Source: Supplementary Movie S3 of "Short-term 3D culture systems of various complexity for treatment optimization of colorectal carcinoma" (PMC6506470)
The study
The authors set up short-term 3D cultures of human colorectal carcinoma cell lines, alone or mixed with fibroblasts and endothelial cells, and compare their responses to drugs and drug combinations with those of 2D cultures.

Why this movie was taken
It follows a 3D co-culture of DLD1 cells; companion movies show HCT116 and SW620. No drug treatment is mentioned. CellTracker dyes applied before mixing mark each cell type: DLD1 tumour cells blue (CMAC), CCD18co normal human colon fibroblasts green (CMFDA), ECRF24 immortalized human endothelial cells red (CMTPX). Tumour cells and fibroblasts are mixed 1:1 with 5% endothelial cells, 1000 cells per well, in U-bottom low-attachment plates in medium with 2.5% Matrigel. Single panel; the methods describe focus-stacked Z-projections of widefield plate-reader images. One frame every 30 min for 24 h; the printed clock runs from 0:00:00 to 24:00:00. The printed scale bar reads 1000 µm (the legend says 200 µm; use the printed bar).

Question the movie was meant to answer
How do the overall shape and size of the culture, and the positions of the three cell types, behave over the first day after seeding?

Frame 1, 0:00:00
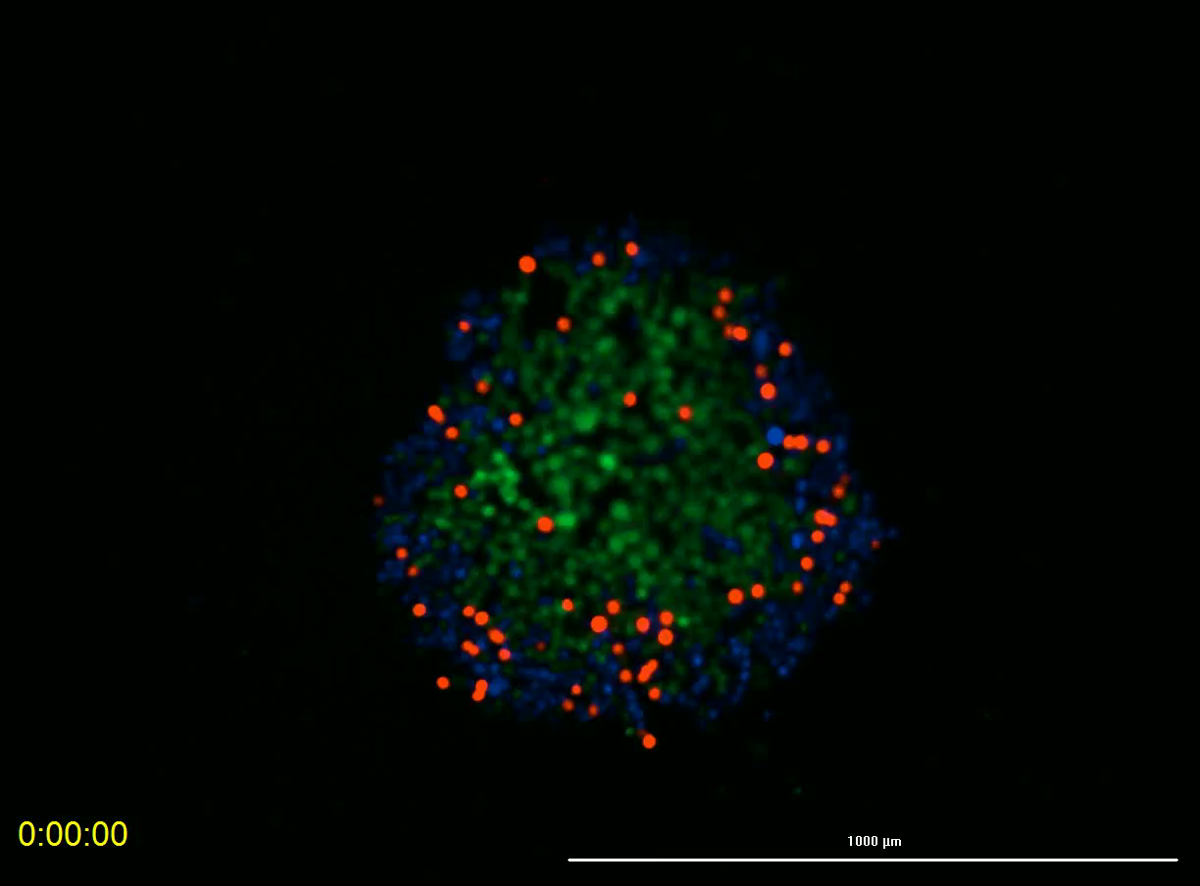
Three cell types have just been brought together where they cannot attach to plastic: DLD1 carcinoma cells, CCD18co fibroblasts and a few ECRF24 endothelial cells. The U-shaped well gathers them by gravity, and dilute Matrigel supplies matrix proteins for integrins to bind. In other spheroid systems, integrin-matrix contacts and then cadherin junctions hold the cells together, and actomyosin tension, often strongest in fibroblasts, pulls the aggregate tight. Differences in adhesion and contractility can then sort the cell types. The movie tests whether this mixture compacts within a day, and where each type ends up.

At time zero the cells form a loose, probably shallow layer about 800 µm across, with a ragged edge, gaps and a few stragglers, so they have settled together but not compacted. The types are already unevenly placed: CMFDA-labelled fibroblasts fill the middle, while CMAC-labelled DLD1 cells show mainly around the rim. This may reflect faster settling of fibroblasts or early sorting before filming, though weak CMAC signal could be hidden under the fibroblasts in a stacked projection. The roughly 60 CMTPX-labelled endothelial cells, close to the 5% seeded, are round and mostly separate, lie mainly toward the periphery, and form no network.

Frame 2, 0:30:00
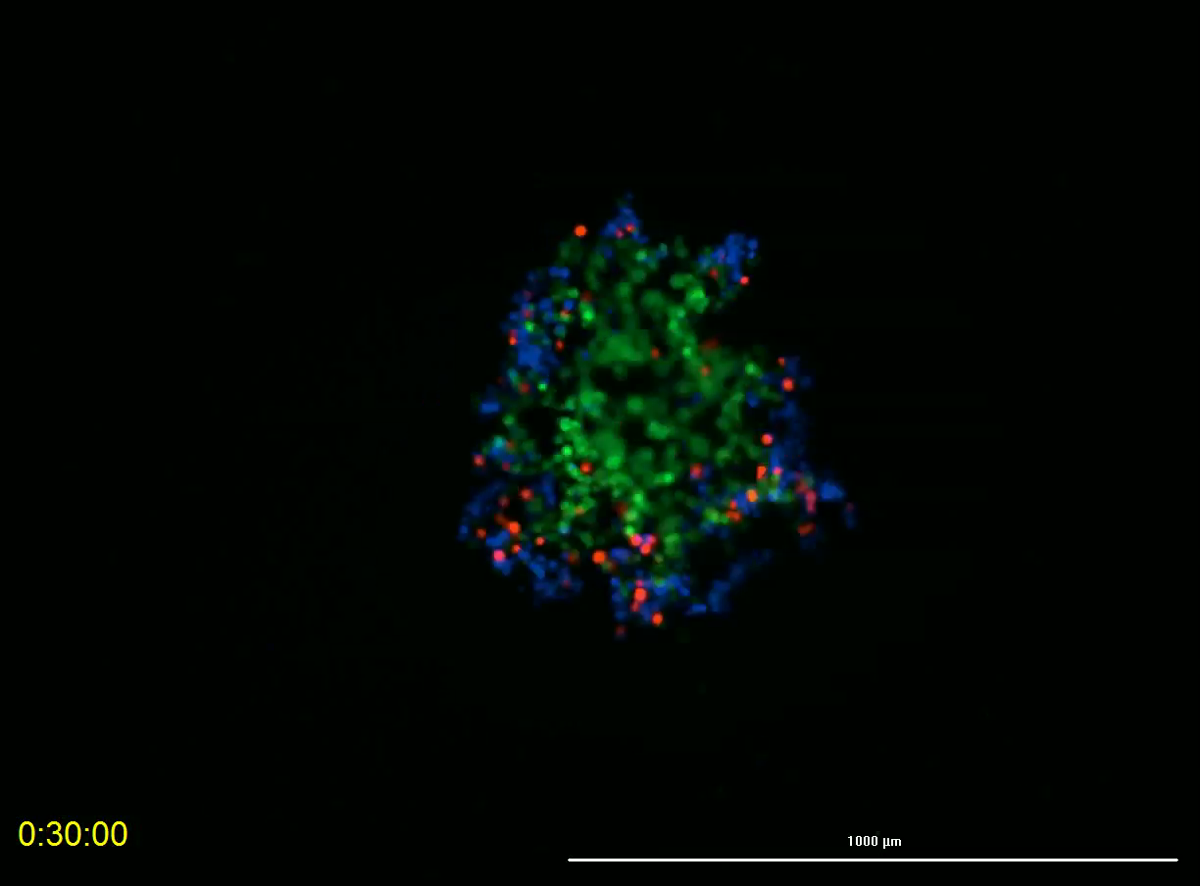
The cells have begun to pull together as a linked sheet: in half an hour the culture shrinks from about 850 µm across to roughly 650 by 730 µm. It tears as it shrinks, with deep notches in the rim and holes among the CMFDA-labelled fibroblasts, which now form clumps and short cords. Gravity sliding cells down the well could also narrow the layer, but should fill gaps rather than open them. Uneven tension is therefore likely, with fibroblast actomyosin pulling on young integrin and cadherin contacts and the weakest ones giving way, though a jolt to the plate could have torn the layer too.

The CMAC-labelled DLD1 cells stay outside the fibroblasts but now gather into patches, perhaps through E-cadherin adhesion. Most endothelial cells remain round and peripheral, many beside DLD1 patches. Fewer are distinct and they look smaller, but a focus or exposure change could explain that, so I would not infer loss.

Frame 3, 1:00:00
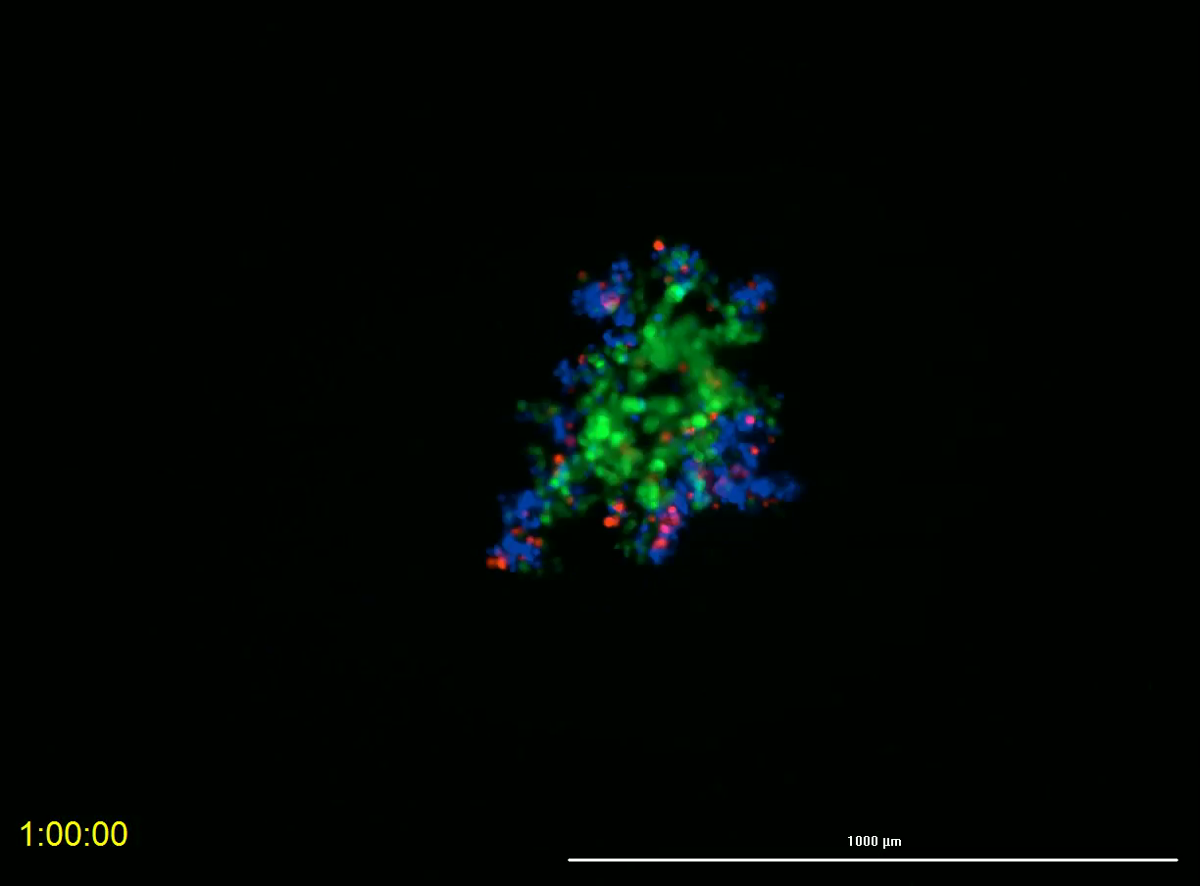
The fibroblasts are drawing the torn sheet into a branched, thicker mass, and the culture contracts to about 515 by 545 µm. CMFDA-labelled cells that were separately visible half an hour ago now merge into broad cords and brighter clumps, as expected if they spread on each other and pile up in depth. Some internal gaps shrink, but a central one and the deep rim notches persist. Continued shrinkage with cords still linking the lobes makes a single jolt a weaker explanation and favours actomyosin tension, although sliding down the well probably still contributes.

The DLD1 cells condense into compact clusters, several at the ends of fibroblast arms, so they are probably being towed inward as well as adhering to one another. One lobe lags far out on a narrow, fibroblast-containing bridge, showing that the pull is uneven. Endothelial cells travel with these clusters, some now in small groups, but form no network.

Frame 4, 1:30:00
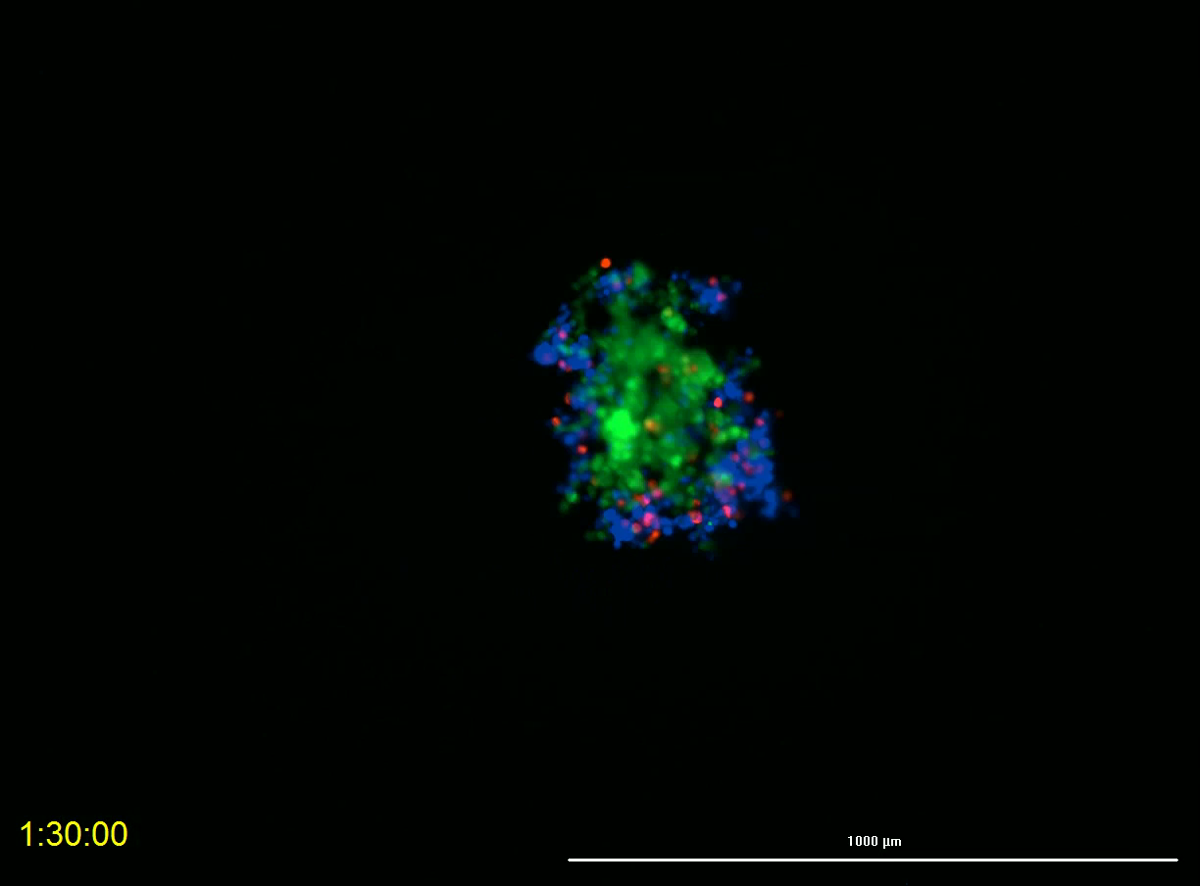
The fibroblasts are closing the branched mass into a more continuous core, and the culture contracts again, to about 435 by 490 µm. The open cords of CMFDA-labelled cells have largely merged, the central gap has narrowed, and one intense clump suggests cells piling up in depth. The width now falls more slowly than in the first hour, as expected if a thicker, better-connected aggregate resists further compaction.

The far DLD1 lobe no longer stands out on its bridge. It was probably reeled in and swung beneath the core, where a DLD1 cluster with endothelial cells now sits, although cells cannot be traced with certainty across 30 minutes. Clusters at the opposite end also shift sideways, so uneven tension may be turning the aggregate; gaps there show that linkage remains incomplete. DLD1 patches now join into a partial outer border, supporting tumour cell adhesion. Most endothelial cells accompany them, while a few overlap the fibroblast core.

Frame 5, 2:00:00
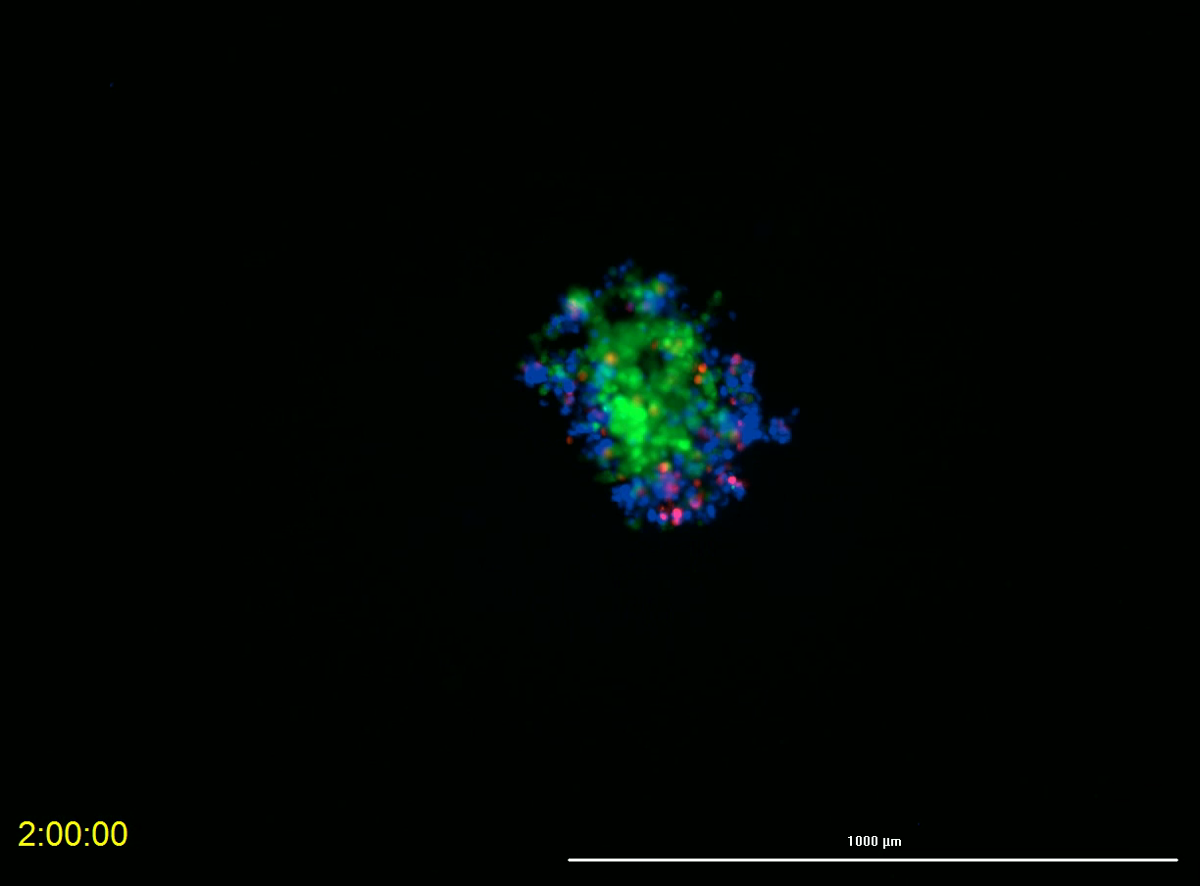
The aggregate is turning and reshaping more than it is shrinking. The whole culture shortens to about 440 µm but reaches 465 µm across its projecting lobes, and the CMFDA-labelled core keeps nearly the same outline, about 285 by 355 µm. CMFDA signal within the core rises by about a sixth, as expected if fibroblasts pile up in depth while the outline holds. Clusters around the rim shift together counterclockwise by about 20°, which supports the turning suggested earlier. Off-centre fibroblast pull is a likely cause, though rolling on the non-adhesive well bottom could add to it.

The DLD1 cluster isolated beyond the upper notch has probably been drawn in to the core's edge, so linkage is improving there, but gaps remain at that end and in the core. On one flank, a DLD1 knot now protrudes on a narrow neck, as if tumour cells cling to one another more firmly than the core can pull them in. Endothelial cells stay scattered, mostly among DLD1 patches with several overlapping the core, still without a network.

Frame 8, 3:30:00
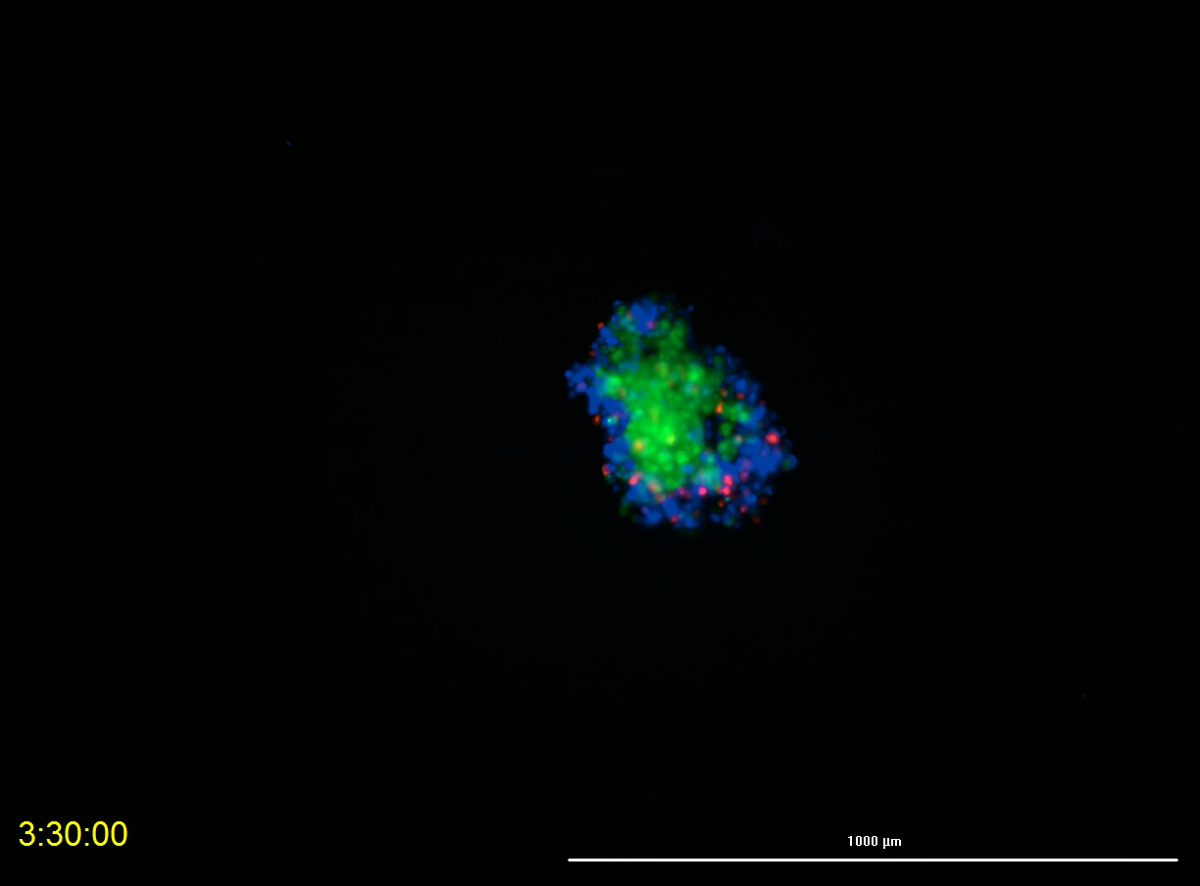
The fibroblast core is now taking in the projecting lobes, and the culture shrinks from about 460 by 435 µm to 375 by 385 µm. This happens in steps: it narrows early as the flank DLD1 knot draws in, and shortens mainly in the last half hour. That knot merged with the broader DLD1 patch beside it, so its narrow neck was transient; I put too much weight on its resisting the core's pull. E-cadherin adhesion among DLD1 cells probably helped shorten it.

At the upper end, the lobes join and the gap between them largely fills, while the hole in the CMFDA-labelled core nearly closes. A fresh gap now separates the core from the DLD1-rich flank, where a few fibroblasts remain, so the core seems to tighten faster than this side can follow. The turning does not continue steadily, making lasting rotation unlikely.

Endothelial cells stay scattered, several now along the core–rim boundary at the lower end, without a network.

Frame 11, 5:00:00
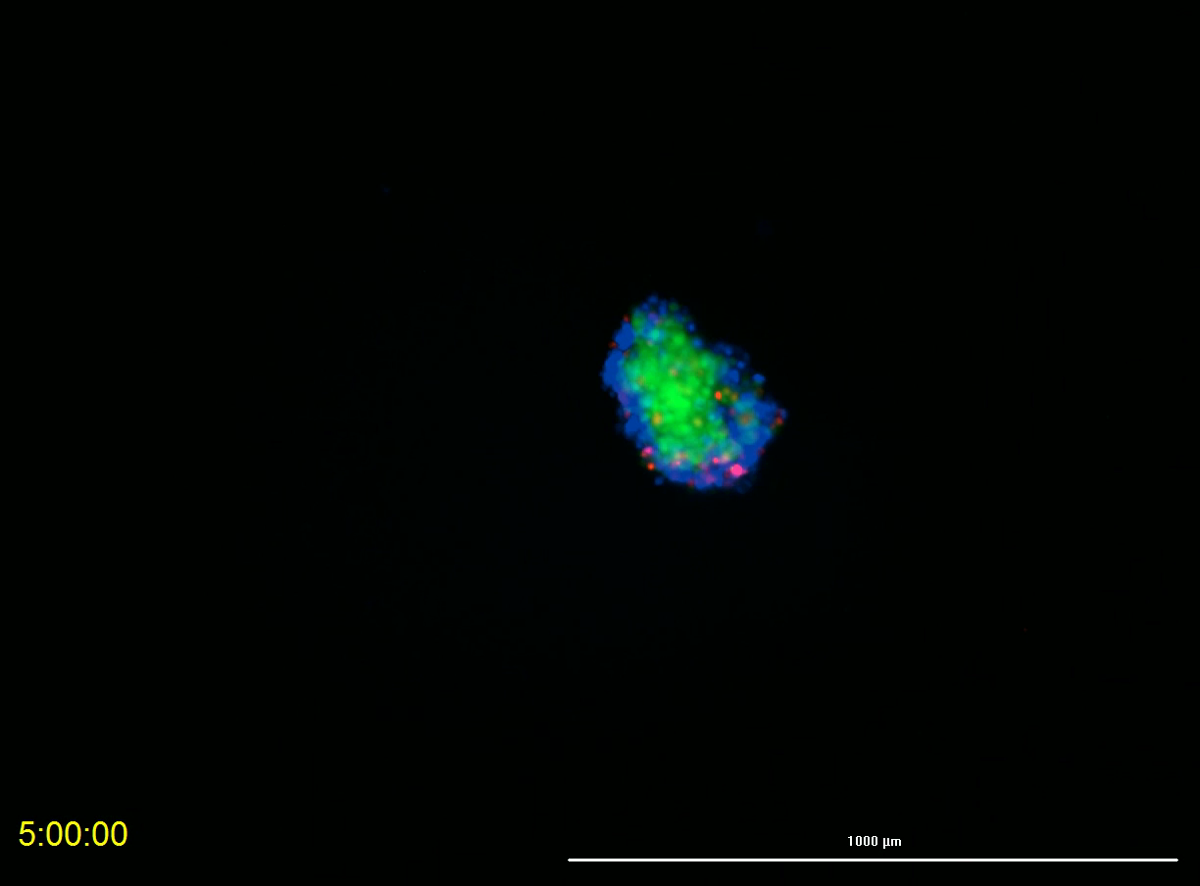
The aggregate is changing from linked lobes into a cohesive, though still lopsided, microtissue as the rim catches up with the fibroblast core. It shrinks from about 375 by 385 µm to 300 by 320 µm, mostly in the first hour and then more slowly, as expected when open spaces run out and packed cells resist further tension. CMFDA-labelled fibroblasts now run without obvious holes into the upper lobe, and the gap beside the DLD1-rich flank mostly closes, so that flank's lag was temporary.

DLD1 cells form a smoother, more continuous border, especially at the lower end, probably because cadherin adhesion flattens their clusters against neighbours. A small DLD1–endothelial knot briefly juts from the flank, then is drawn back within an hour, showing that loose pieces can still be recovered. Endothelial cells gather mainly along the lower rim, with one bright spot that may be several cells together; others overlap the core. They still form no network.

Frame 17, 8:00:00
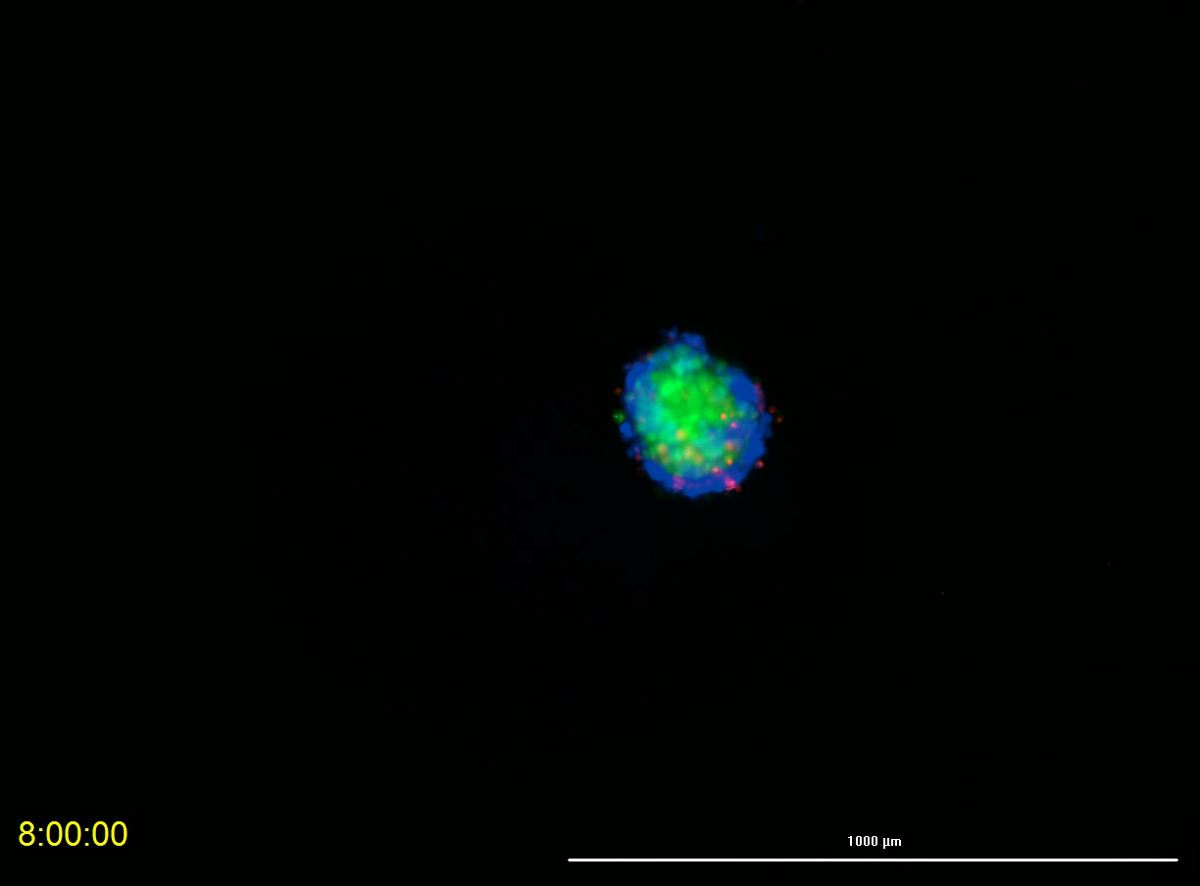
The aggregate is rounding into a spheroid, behaving increasingly like a viscous droplet whose cortical tension and adhesion minimise exposed surface. It shortens along its long axis from about 350 to 280 µm while its short axis stays near 245 µm, so it rounds more than it shrinks. The notch between the upper lobe and the DLD1-rich flank fills mostly by 7:00, and the elongated fibroblast core becomes rounder and more central. With few gaps left, slow cell rearrangement probably now matters more than pulling in separate lobes.

DLD1 cells form a smoother, nearly continuous band around the fibroblasts, and CMAC signal reaches inward over the core's margin, narrowing the CMAC-poor centre to roughly 110 µm. More contractile fibroblasts may hold the centre while cadherin-linked tumour cells spread around them; fibroblast cores also form in other epithelial-like tumour spheroids with cancer-associated fibroblasts (PMC13684131). Because fibroblasts began centrally, this need not be sorting from a random mix, and the projection leaves the depth arrangement unclear.

A loose DLD1 cap persists at the upper end, and a CMFDA-positive cell or fragment stays outside the rim from about 6:00, so incorporation is incomplete. Endothelial cells remain scattered through the lower core and rim, without a network.

